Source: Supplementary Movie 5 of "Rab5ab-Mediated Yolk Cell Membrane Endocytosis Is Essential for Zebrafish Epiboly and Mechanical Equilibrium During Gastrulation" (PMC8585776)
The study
The authors ask what membrane turnover in the yolk cell does during zebrafish epiboly, the spreading of the blastoderm (enveloping layer, EVL, and deep cells, DCs) over the yolk. They inject morpholinos into the yolk syncytium at the 512-1024-cell stage, so that knockdown is confined to the yolk cell, against rab5ab, a small GTPase of the endocytic pathway.

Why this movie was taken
To follow whole-embryo morphology at the high morpholino dose. Left: sibling embryo injected with control morpholino ("Control YMo"). Right: sibling injected with 8 ng rab5ab morpholino ("Rab5ab YMo 8ng"). Bright field on a macroscope, no fluorescent marker; embryos are in their chorions. At the start a cap of blastomeres sits on the yolk cell. One frame every 5 min; printed clock 00:00 to 15:00 (read as h:min). The caption says sphere stage to 16 h post fertilization, which may not match the clock exactly. Scale bar 250 µm. White arrows added by the authors mark the leading front; a red arrow and an asterisk may also appear.

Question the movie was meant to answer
How do the shape and development of embryos with high-dose rab5ab knockdown in the yolk cell compare with controls over time?

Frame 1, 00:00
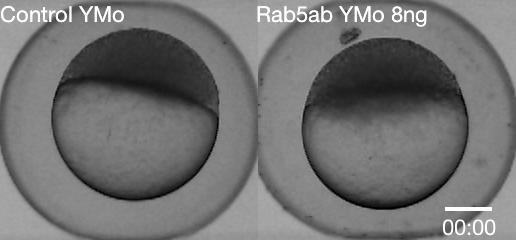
Each embryo is a cap of blastomeres on one large yolk cell: deep cells lie inside, covered by the EVL epithelium, whose margin is attached to the yolk syncytial layer (YSL), a nucleated cytoplasmic belt continuous with the thin cytoplasm around the yolk. In normal epiboly, known from other work, the yolk cell domes up under the cap and deep cells intercalate radially. Later, actomyosin in the external YSL helps pull the EVL margin toward the vegetal pole while yolk surface membrane ahead of it is removed by endocytosis. Rab5 directs endocytosed membrane to early endosomes, so depleting it only in the yolk cell asks whether yolk membrane turnover is needed for the blastoderm to advance and for the embryo to keep its shape.

Both embryos are now round and near the start of epiboly, with light-scattering cells covering roughly the animal 40% and a clear, uncovered yolk below. No difference in spread is evident yet. The control's cell–yolk boundary is sharp and tilted; the Rab5ab embryo's is blurred, with a diffuse shadow extending into the yolk. That could be an altered YSL or cytoplasm mixed with yolk, but a tilted or out-of-focus margin would look similar, so it is not yet a phenotype.

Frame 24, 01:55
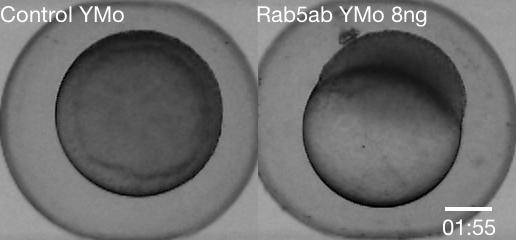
The control blastoderm has probably thinned and spread to about the equator, while the Rab5ab blastoderm has hardly advanced. In the control, light-scattering cells seem to fill the whole disc by about an hour, too fast for epiboly alone, so the embryo has most likely rolled to a near pole-on view. The ring inside its outline, faint at 01:15 and clear by 01:55, is probably the thickened blastoderm margin, consistent with the germ ring forming near 50% epiboly, though this view prevents exact measurement.

The Rab5ab yolk does bulge into the cap, so doming seems at least partly preserved. Yet its margin has tilted without net vegetal progress, most yolk remains bare, and from about 01:15 the outline pinches where cap meets yolk. Perhaps unremoved yolk membrane, or altered YSL and yolk tension, holds the margin back while the cap rounds up; bright field cannot separate these.

The control boundary also blurred by 00:20, so the Rab5ab embryo's initial shadow was probably orientation, not a phenotype.

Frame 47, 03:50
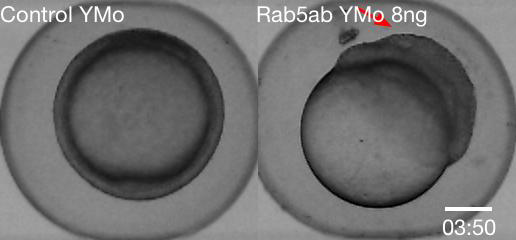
The control blastoderm is closing around the yolk's widest circumference. The smooth, bare yolk edge still exposed on one flank at 01:55 gains a grainy cellular border, and by about 03:10 cells rim the whole embryo. The strengthening, even ring is now better read as the yolk-blastoderm interface in profile than purely as the germ ring. This fits a margin at or beyond the equator, although the pole-on view hides its exact position.

The Rab5ab blastoderm gains little ground. One margin seems to slide about 20–25° down the yolk flank while the other seems to retreat by about 15°, but surface marks on the bare yolk turn about 15° the same way. The embryo is therefore turning, which accounts for the apparent retreat and leaves one margin nearly fixed while the other advances by roughly 10°. Both become overhanging lips above a deep crease, so the cap probably remains attached there while its cells bulge outward, as expected if yolk-side traction or membrane removal is inadequate. From 02:35 the cap's upper contour flattens, then dents; by 03:10 a pale pocket, possibly fluid or loosened cells, appears near the authors' red arrow. No rupture is evident.

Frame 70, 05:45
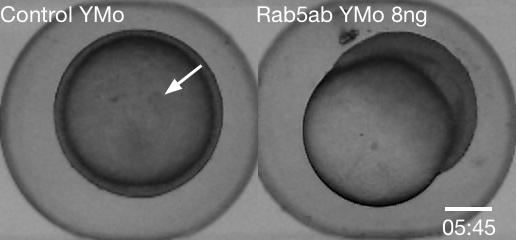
The control blastoderm is closing over the vegetal pole. From about 04:30 a darker front spreads inward from all sides over the yolk, and the clear centre shrinks almost to nothing by 05:45, when the authors' arrow marks the leading front inside the disc. One sector of the front is darker and broader, perhaps the thicker dorsal side. The peripheral cell layer thins while the embryo's diameter hardly changes, as expected if cells redistribute over the yolk. This suggests the pole-on view lies along the animal-vegetal axis, so the disc had been largely yolk rather than wholly cell-covered.

The Rab5ab blastoderm instead reshapes almost in place. Its dent fills by about 04:50, leaving a smooth dome, so that deformation was reversible and any EVL breach remains unproven. The overhanging lips flatten, yet one margin stays fixed and the other gains only about 5°; the cap now spans roughly 155° of the yolk's outline against 140° at the start. Pale streaks separate layers within the cap near the asterisk; these could be fluid, looser deep cells or internalizing mesendoderm. Cell movement thus persists without effective margin advance, consistent with, though not proving, impaired yolk-side membrane removal or traction.

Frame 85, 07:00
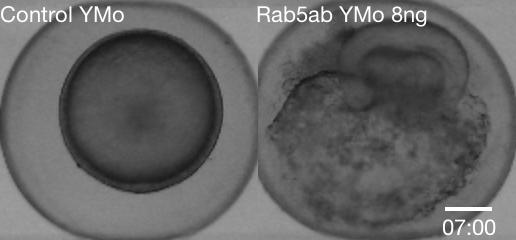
The Rab5ab yolk cell is pinched at the blastoderm margin, recoils and then bursts. From about 05:50 yolk shifts into the cap, stretching its cells thin; a furrow deepens at the margin that had barely moved, and the opposite margin slides down the flank. After 06:10 this reverses: within five minutes the advanced margin snaps back toward the animal side, yolk is squeezed out of the cap into the bare yolk, and by 06:20 the neck is about a third narrower, enclosing a small yolk pocket. The bare yolk surface away from the furrow then turns granular. The granularity spreads as the yolk swells, and by 07:00 yolk disperses into the perivitelline space while the cap persists as a rounded shell.

Actomyosin at the margin or YSL probably tightened like a purse string while most yolk was uncovered, overloading the yolk membrane; weakened yolk membrane or cortex could also explain the rupture. In betty boop mutants a similarly precocious marginal constriction bursts the yolk cell (PMC2652113). The Rab5ab margin thus apparently generates force without productive advance.

The control closes over its yolk: the last clear centre disappears by about 05:50–06:00, and a dark patch, probably the gathering tail-bud cells, forms where the fronts met and deepens until about 06:35.

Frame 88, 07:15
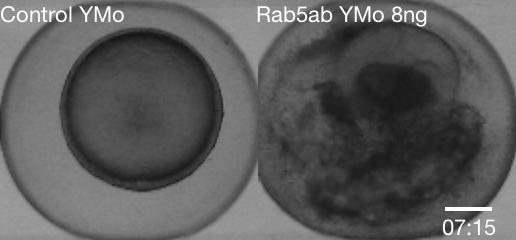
The Rab5ab yolk cell has lost its remaining integrity, and its collapse is now complete enough that recovery is very unlikely. The last smooth stretch of yolk surface, on the furrow side, buckles by 07:05 and gives way to a ragged dark clump by 07:10. Rounded bodies, either yolk globules or shed cells, appear briefly beside the cap before debris spreads through the perivitelline space.

The spilled yolk also turns opaque within minutes, probably because yolk proteins precipitate or clump on meeting dilute perivitelline fluid, as in other ruptured fish eggs. The yolk held inside the cap darkens over the same minutes, so the constriction probably did not seal it off. The cap still holds a rounded outline, fainter toward the furrow, suggesting that its cells remain cohesive for now. Failure therefore centres on the yolk cell, although these frames cannot separate excess tension from a weakened membrane.

The control shows no clear change; its yolk remains intact within the blastoderm.

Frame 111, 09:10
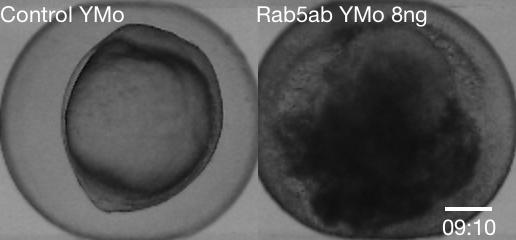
The control, its yolk now enclosed, is building a body axis. It rolls from a pole-on to a side-on view between 07:35 and 07:55, so that sudden elongation is not growth. The central dark patch shifts to one end as it rolls and ends up beside a pointed tail bud, supporting the earlier reading that it marked vegetal closure. No bare yolk remains. At the opposite end, thick tissue, probably the anterior neural plate and underlying head mesendoderm, indents the yolk. Both flanks look equally thick until about 08:45, so the axis probably lies on the surface facing toward or away from the viewer. The embryo then turns about its long axis, and by 09:10 a thin sheet, probably ventral, lines one flank while the axis swings toward the other.

The Rab5ab cap outlives its yolk cell by more than an hour, then disintegrates. It keeps a pale, domed shell around a sharp yolk plug until about 08:10; from 08:30 that boundary blurs, and by 09:10 dark material fills much of the cap and its outline is breaking up. Its cells are probably losing cohesion and dying as yolk seeps among them, a consequence of the rupture rather than direct evidence of a Rab5 role in them.

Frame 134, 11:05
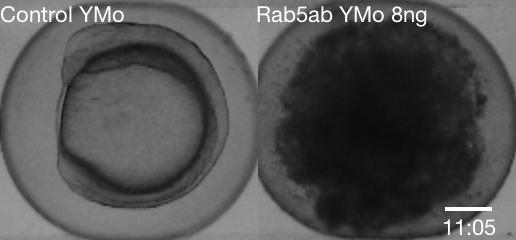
The control embryo is building its body axis along one side of an intact yolk cell. It goes on turning about its long axis until about 10:05, which brings the axis into profile: the dorsal tissue along the trunk appears to become more than twice as thick by 09:45, then keeps almost the same thickness to 11:05, so most of that change is viewing angle rather than growth. The ventral side stays a thin sheet, which fits cells having gathered dorsally earlier. The tail bud also changes from a point to a rounded bulge mostly during the turn. The head still rises after the turning slows, to a blunt lobe that overhangs the yolk with a notch beneath it by 11:05, probably the neural plate condensing into a keel and brain rudiment above the head mesendoderm. Somites are not clearly resolved.

The Rab5ab cap loses its last recognisable outline by about 09:50, as dark material fills its remaining pale shell. From about 10:10 the mass hardly changes, while the surrounding fluid becomes less granular, probably as debris settles or sticks to the clump. No organised tissue movement remains, so the embryo is almost certainly dead, its remains coagulated with yolk.

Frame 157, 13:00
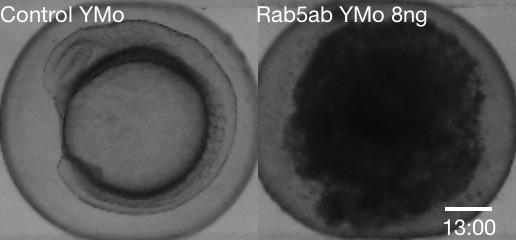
The control embryo has entered segmentation and is shaping its eyes. Presomitic mesoderm along the trunk is dividing into somites: faint transverse lines appear around 11:45, and by 13:00 they form a row of regular, block-like units between the yolk and the dorsal surface. In zebrafish generally, a segmentation clock sets the spacing and cells epithelialize at each new boundary; I cannot count somites reliably here. In the head, a faint curved contour at 11:45 becomes a distinct oval by 13:00, most likely an optic primordium evaginating from the forebrain. The head also bulges further beyond the yolk, deepening the notch beneath it, while the tissue that indented the yolk flattens into an even band, partly perhaps through slight turning. The yolk cell remains intact throughout.

The Rab5ab remains only compact slightly, with a sharper, retracted edge on one side. With no organised movement, this is probably passive settling or clotting, so the embryos now differ as a patterned body versus dead, coagulated material.

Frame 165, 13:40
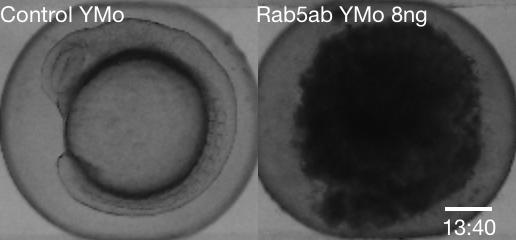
The control embryo keeps refining its segmented body plan, with modest changes over these 40 minutes. The optic primordium becomes rounder and more sharply outlined within the head, consistent with the eye rudiment continuing to separate from the forebrain, though slight turning could contribute. The tail bud grows blunter and its tip rises a little beside the yolk toward the head, while the dark wedge beneath it shrinks. This is probably early tail outgrowth, which in zebrafish generally combines continued axial extension with the bud lifting off the yolk; here it is not yet clearly free. The evenly spaced somite boundaries can now be followed farther toward the tail than at 13:00, as expected if one or two somites were added, though the faint contrast keeps the count approximate.

The Rab5ab remains lose a soft bulge on one flank as their edge gradually retracts and the nearby fluid clears. Without coordinated tissue movement, this still fits passive clotting and settling of dead material.

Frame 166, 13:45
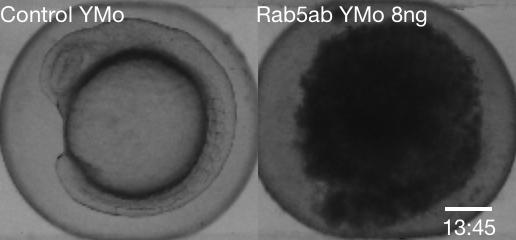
The control embryo shows no clear developmental step over these five minutes. Several somite boundaries along the trunk look crisper or fainter than before, but both embryos' fields brighten and soften together at this moment, so this is a change in imaging, not in the tissue. Zebrafish typically add a somite pair about every half hour at standard temperature, so a new one need not appear in this interval, and none can be identified. The tail bud's tip sits marginally further from the yolk, which could be continued outgrowth, but the difference is too small to separate from a slight turn. The optic primordium and yolk cell keep their form.

The Rab5ab remains are also unchanged: the clotted yolk and cell debris keep the same ragged edge, with no sign of living tissue movement.

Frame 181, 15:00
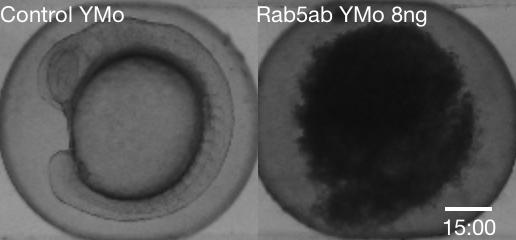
The control embryo keeps elongating its tail and extending its segmented trunk. Between 13:45 and 15:00 the tail bud grows steadily from a small, low tip into a broader, rounded lobe, and the dark wedge beneath it narrows. The yolk narrows slightly along the head-tail gap side, perhaps as the growing axis reshapes it, though slight turning could contribute. This sustained change supports the earlier reading of tail outgrowth, probably fed by tail-bud progenitors, but the bud is still not clearly free. The row of evenly spaced somite boundaries now reaches well toward the tail, consistent with several added somites, though low contrast leaves the number approximate. The optic primordium stays sharply outlined.

The Rab5ab remains crack and shrink: a cleft opens at one edge by about 14:00 and its upper side retracts, most visibly until about 14:35. The clump loses about 8% of its projected area by 15:00, still shrinking but more slowly. This is probably clotted yolk and cell debris contracting passively.

The movie thus ends with a segmented control and a dead high-dose sibling whose failure began as stalled, uneven epiboly, then constriction and yolk-cell rupture. That supports a yolk-cell requirement for Rab5ab, but one embryo cannot exclude morpholino toxicity.

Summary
In zebrafish epiboly, deep cells intercalate and the EVL, attached to the yolk syncytial layer, is drawn over the yolk while yolk membrane ahead of it is internalized (known from other work). At 00:00 both blastoderms cap roughly the animal 40%. The control rims its yolk by about 03:10, and from 04:30 its front converges on the vegetal pole, closing at about 05:50–06:00. It rolls into side view by 07:55 with a tail bud, then turns into profile by about 10:05. Its head overhangs the yolk by 11:05, somites and an optic primordium are visible by 13:00, and its tail bud enlarges by 15:00.

The Rab5ab yolk cell bulges into its cap, but the cap's span grows only from about 140° to 155° of the yolk outline, and at 05:45 most yolk is still bare. From 05:50 yolk shifts into the cap and a furrow deepens at the margin; after 06:10 the margin recoils, squeezing yolk back out, and the neck narrows by about a third. Yolk escapes by 07:00, probably because marginal contraction overloads the yolk surface. The cap holds together until about 08:10, then disintegrates; afterwards only clotted remains contract.

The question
High-dose embryos fail during epiboly, whereas the control forms a patterned axis. The first clear difference is stalled, uneven margin advance with a pinched outline (01:15–03:50). At 05:45 the control blastoderm has almost closed over its yolk while the Rab5ab cap leaves most yolk bare. Constriction and rupture follow (05:50–07:15), and 09:10–15:00 contrasts axis formation with disintegration. The movie answers the morphological comparison clearly for this pair, but the mechanism only partly. It shows neither endocytosis, actomyosin nor knockdown level, and one embryo per condition cannot exclude toxicity or injection damage. Two other movies of this study help: a 4 ng embryo is delayed but survives and forms an axis, and another high-dose embryo is reported to burst. The control's pole-on view also prevents measuring early epiboly rates.

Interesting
1. The Rab5ab margin constricts without covering the yolk, and recoils as it does so (05:50–06:20). Ring contraction may be uncoupled from vegetal advance, with yolk membrane either resisting or weakened. In betty boop mutants, rapid marginal constriction at 50% epiboly likewise bursts the yolk cell (PMC2652113). Constriction is clear; its cause is uncertain. Image myosin and membrane reporters in the yolk cell, measure recoil after laser cuts, and test whether mild yolk-restricted myosin inhibition delays rupture.

2. One flank advances slightly while the other stays almost fixed (01:55–05:45); the apparent retreat is explained by the whole embryo turning. The uneven advance could reflect patchy morpholino spread or dorsoventral differences in the YSL: in the 4 ng embryo, the flank with the projecting lip becomes the tail bud. The asymmetry is modest and fairly likely, though tilt may exaggerate it. Co-inject a fluorescent tracer, mark dorsal with a goosecoid reporter, and compare many embryos with rab5ab mRNA rescue.

3. The stalled cap dents and recovers (02:35–04:50), then shows internal pale streaks (05:45). Deep cells may keep rearranging, perhaps internalizing, despite margin arrest; fluid pockets are an alternative. Confidence is low. Track labelled nuclei by light-sheet microscopy, with a mesendoderm reporter and dextran in the interstitial fluid.

